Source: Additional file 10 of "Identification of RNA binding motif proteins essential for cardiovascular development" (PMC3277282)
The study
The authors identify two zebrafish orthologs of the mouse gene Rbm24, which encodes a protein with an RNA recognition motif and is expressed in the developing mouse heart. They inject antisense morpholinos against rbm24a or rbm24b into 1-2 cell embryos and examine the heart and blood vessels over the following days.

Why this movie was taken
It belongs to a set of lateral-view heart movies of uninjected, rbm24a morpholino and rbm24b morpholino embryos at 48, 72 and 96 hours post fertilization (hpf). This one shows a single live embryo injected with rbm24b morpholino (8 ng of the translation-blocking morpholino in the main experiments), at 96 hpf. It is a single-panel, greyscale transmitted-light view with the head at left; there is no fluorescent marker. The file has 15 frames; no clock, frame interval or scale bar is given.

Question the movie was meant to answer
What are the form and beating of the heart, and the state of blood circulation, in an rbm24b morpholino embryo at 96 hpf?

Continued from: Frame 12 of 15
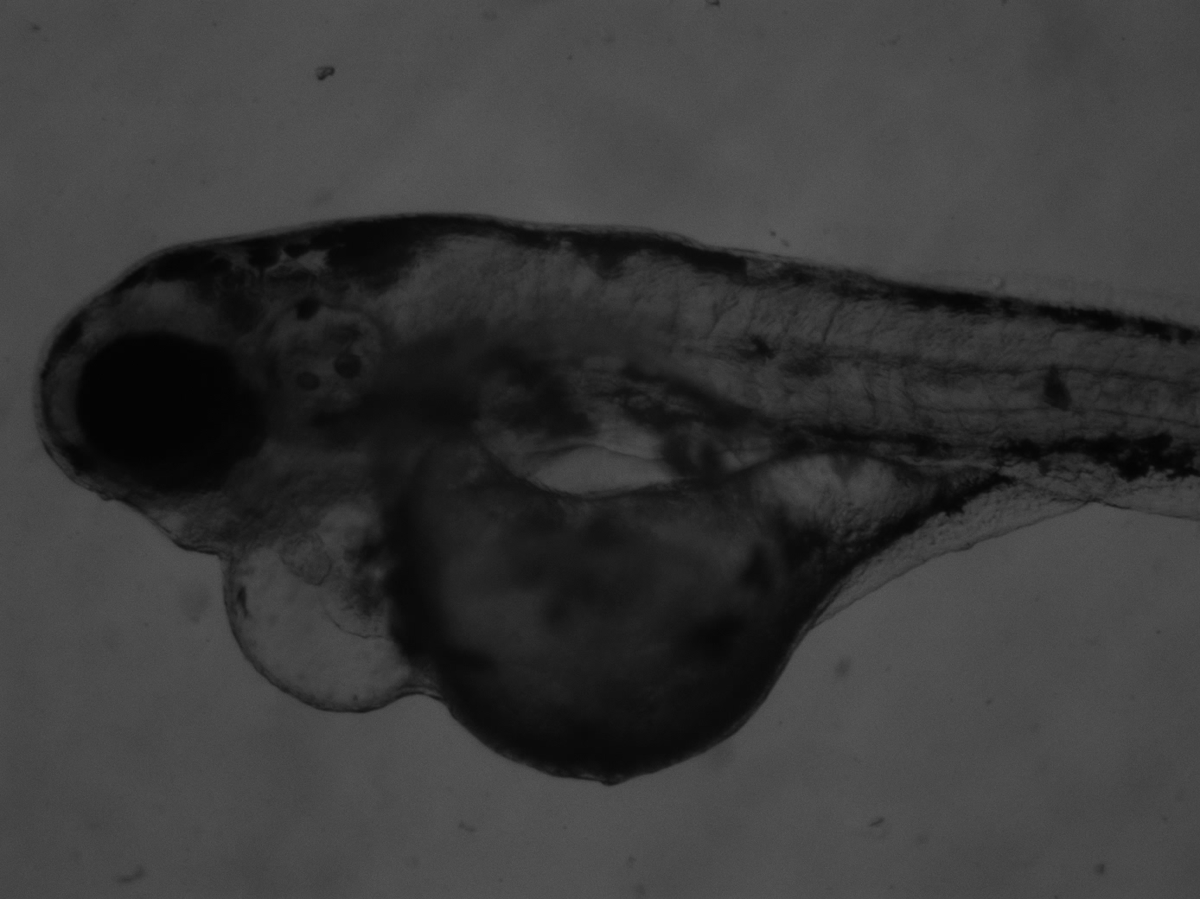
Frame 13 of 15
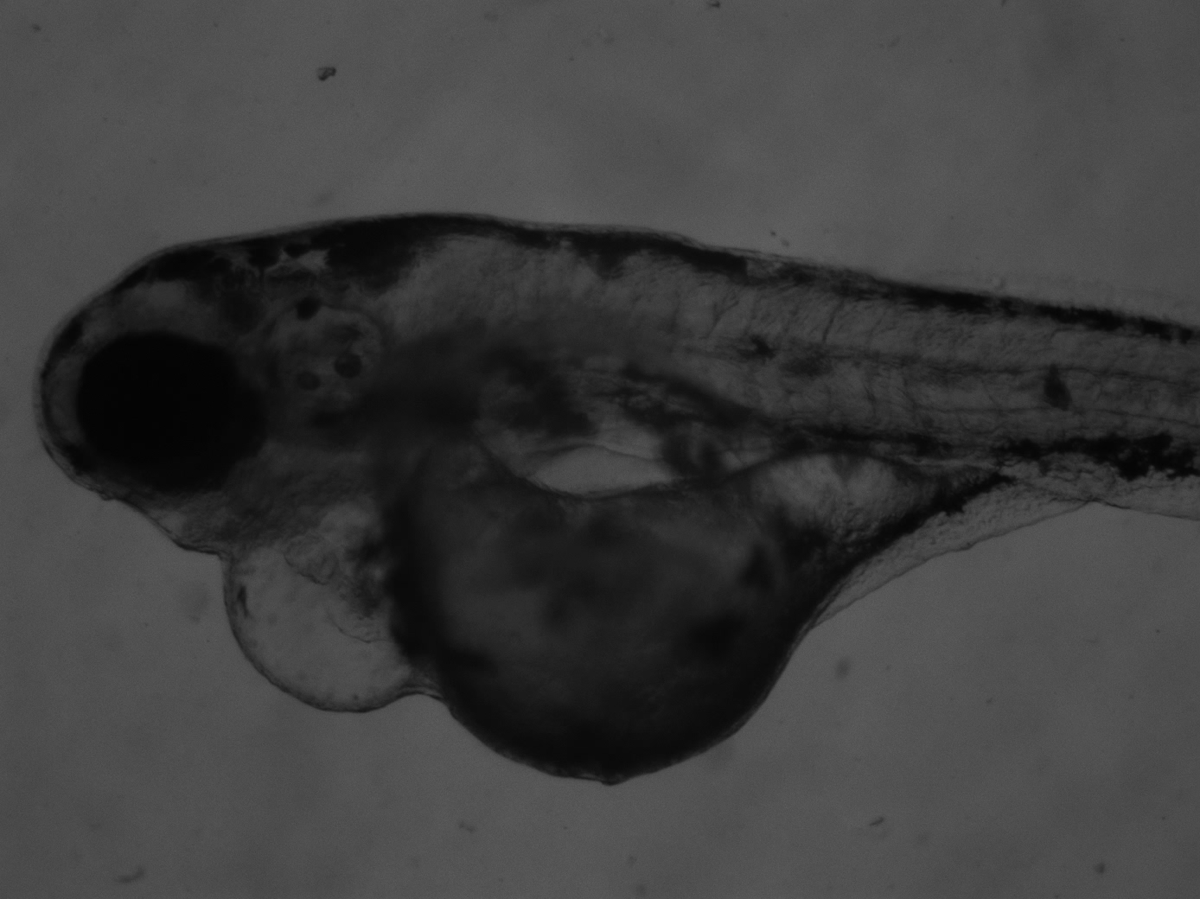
The atrium begins to refill after its strongest emptying, so venous return or elastic recoil still stretches it between beats. Its free wall moves outward a little all along its visible length, though it stays faint and well short of its fullest curve. The probable ventricle is still rounded at the atrioventricular junction, but its lower edge now slopes and darkens as if its wall were folding or thickening, probably early contraction. Ventricular contraction with atrial filling is the alternation seen in earlier beats, here caught at an earlier point than usual.

The phase advances less in this one step than in most others, so the frames no longer sample the beat at even thirds. That could be a change in heart rhythm or slight unevenness of sampling, and nothing here separates them. The ventricle is as pale as before and the dark core near the inflow does not advance toward it. The oedema is unchanged and no blood cells can be followed in the trunk.

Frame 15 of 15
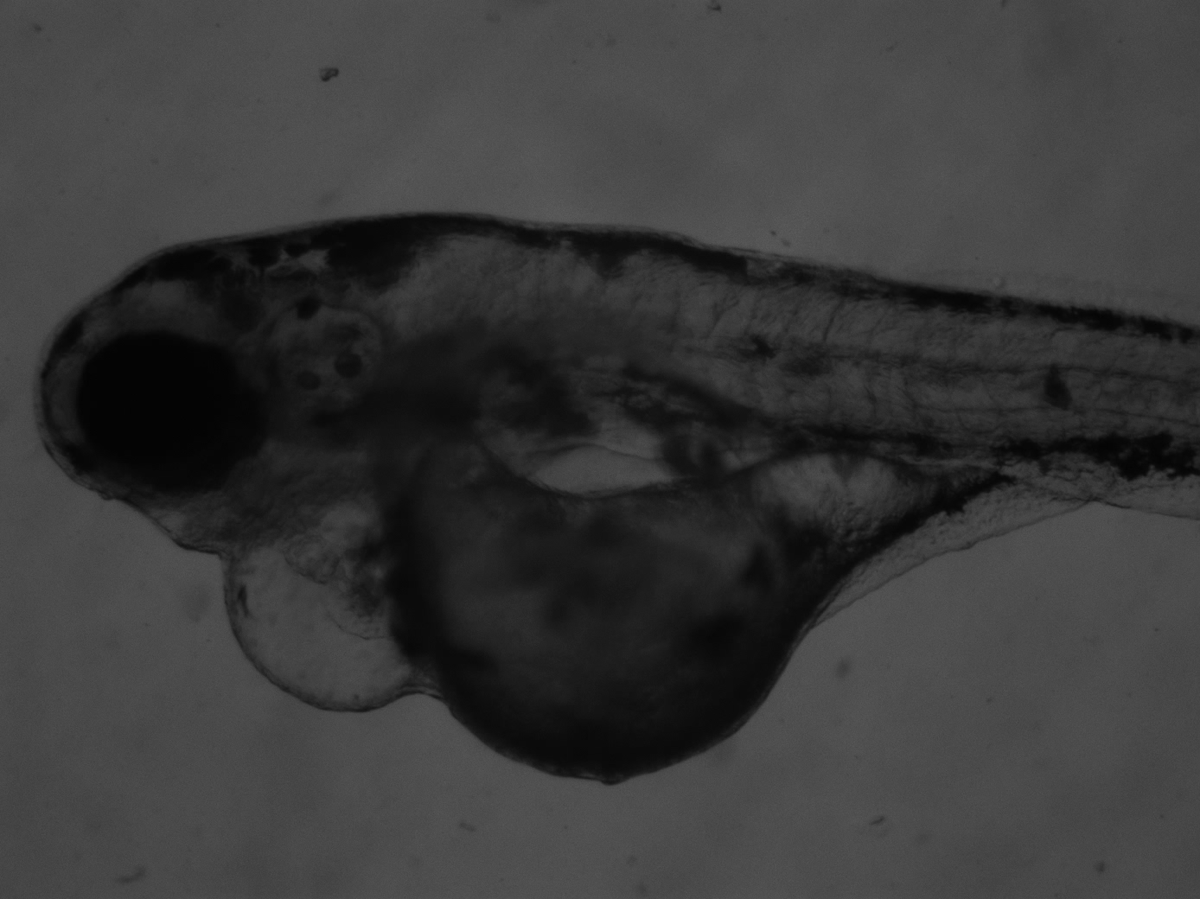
The heart goes through a further cycle, its fourth contraction caught directly, and this time the atrium shows it best. The atrial free wall swells to a clear, rounded curve in the pericardial fluid as the probable ventricle takes its slanted shape. It then draws back toward the yolk and fades, and the ventricle regains its rounded end. Atrial filling during ventricular contraction, followed by atrial emptying into the relaxed ventricle, would produce this order.

The slanted ventricle appears in the middle frame of this interval, five frames after the last one seen instead of three. The earlier spacing therefore does not establish a fixed rhythm, and one departure does not establish arrhythmia.

This rbm24b morphant heart still beats to the end, with much the same atrial excursion as at the start, but it is small, strung out and surrounded by unchanged oedema. The ventricle stays pale, and no moving blood cells appear along the trunk, though an uninjected larva filmed in the same way at this age shows blood streaming there. Little or no blood is therefore reaching the trunk, through weak contraction, poor filling, obstructed flow or scarce blood.

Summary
The zebrafish heart fills its atrium from the yolk side, passes blood through the atrioventricular canal and ejects it from the ventricle. At 96 hpf, this rbm24b morphant has a small, strung-out heart in a swollen pericardial cavity (frame 1), though its eye, ear and trunk have formed. Zebrafish embryos can survive several days without circulation [PMC7554775], so formed organs do not prove flow.

The heart beats throughout frames 1–15. In frames 3, 6, 9 and 14 the atrium is fullest, its free wall bulging sharply, while the ventricle's atrioventricular end tapers, probably ventricular contraction. In frames 4 and 12 the atrium is emptiest and the ventricle rounded, probably filled. Frames 2, 5, 8 and 11 lie between, with the atrium filling. The contracted state recurs every third frame until frame 9, then only at frame 14. Oedema is unchanged and no moving blood cells are detected in the trunk.

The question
The movie answers most of this. Form is fairly clear: pericardial oedema surrounds a small heart whose chambers lie in line, unlike the compact, tucked heart of the uninjected 96 hpf movie, though one lateral view cannot fully establish looping. Beating is clear: the atrial wall moves by roughly a tenth to a fifth of its visible width in each sampled cycle. The chambers' opposite changes suggest preserved atrioventricular conduction, but the ventricular phase is inferred from small shape changes. Rate, regularity and stroke volume cannot be measured without a clock. Circulation is absent or too weak to detect: nothing moves along the trunk vessels above the noise, whereas uninjected 72 and 96 hpf larvae filmed in the same series show streaming blood that remains detectable at this movie's noise level. Very slow or sparse flow could still be missed. Zebrafish Rbm24 loss is reported to impair sarcomere assembly and contractility [PMC5359592], but sarcomeres are not visible here. Attributing this embryo's defect to Rbm24b needs controls and rescue.

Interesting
1. The heart beats, yet the trunk shows no flow and the ventricle is equally pale filled or contracted. Weak ejection, obstructed flow, scarce red cells or failed vessels could each explain this. Confidence in the mismatch is fairly high, but low for its cause. A gata1 red-cell reporter with a vessel reporter and fast imaging would separate these.

2. The three-frame pattern breaks after frame 11. A steady drift of particles in the bath argues against a missing frame, but if several beats fall between frames, a slight timing change would be enough. Arrhythmia is therefore possible at low confidence. High-speed, time-stamped imaging would settle it.

3. The dark core beside the atrium stays put while finer specks shift with the beat and return. It is probably pigment on the yolk, with specks that may be stagnant blood or wall texture; confidence is low to moderate. The red-cell reporter or a pigment-free embryo would tell.

4. The yolk is large and the lower jaw hardly protrudes, whereas the uninjected 96 hpf larva has a much smaller yolk and a protruding mouth. Poor circulation, developmental delay or morpholino toxicity could cause this. I am fairly sure of the appearance, but not its cause. Compare an rbm24b mutant, mRNA rescue, and tnnt2a morphants, whose hearts do not beat.

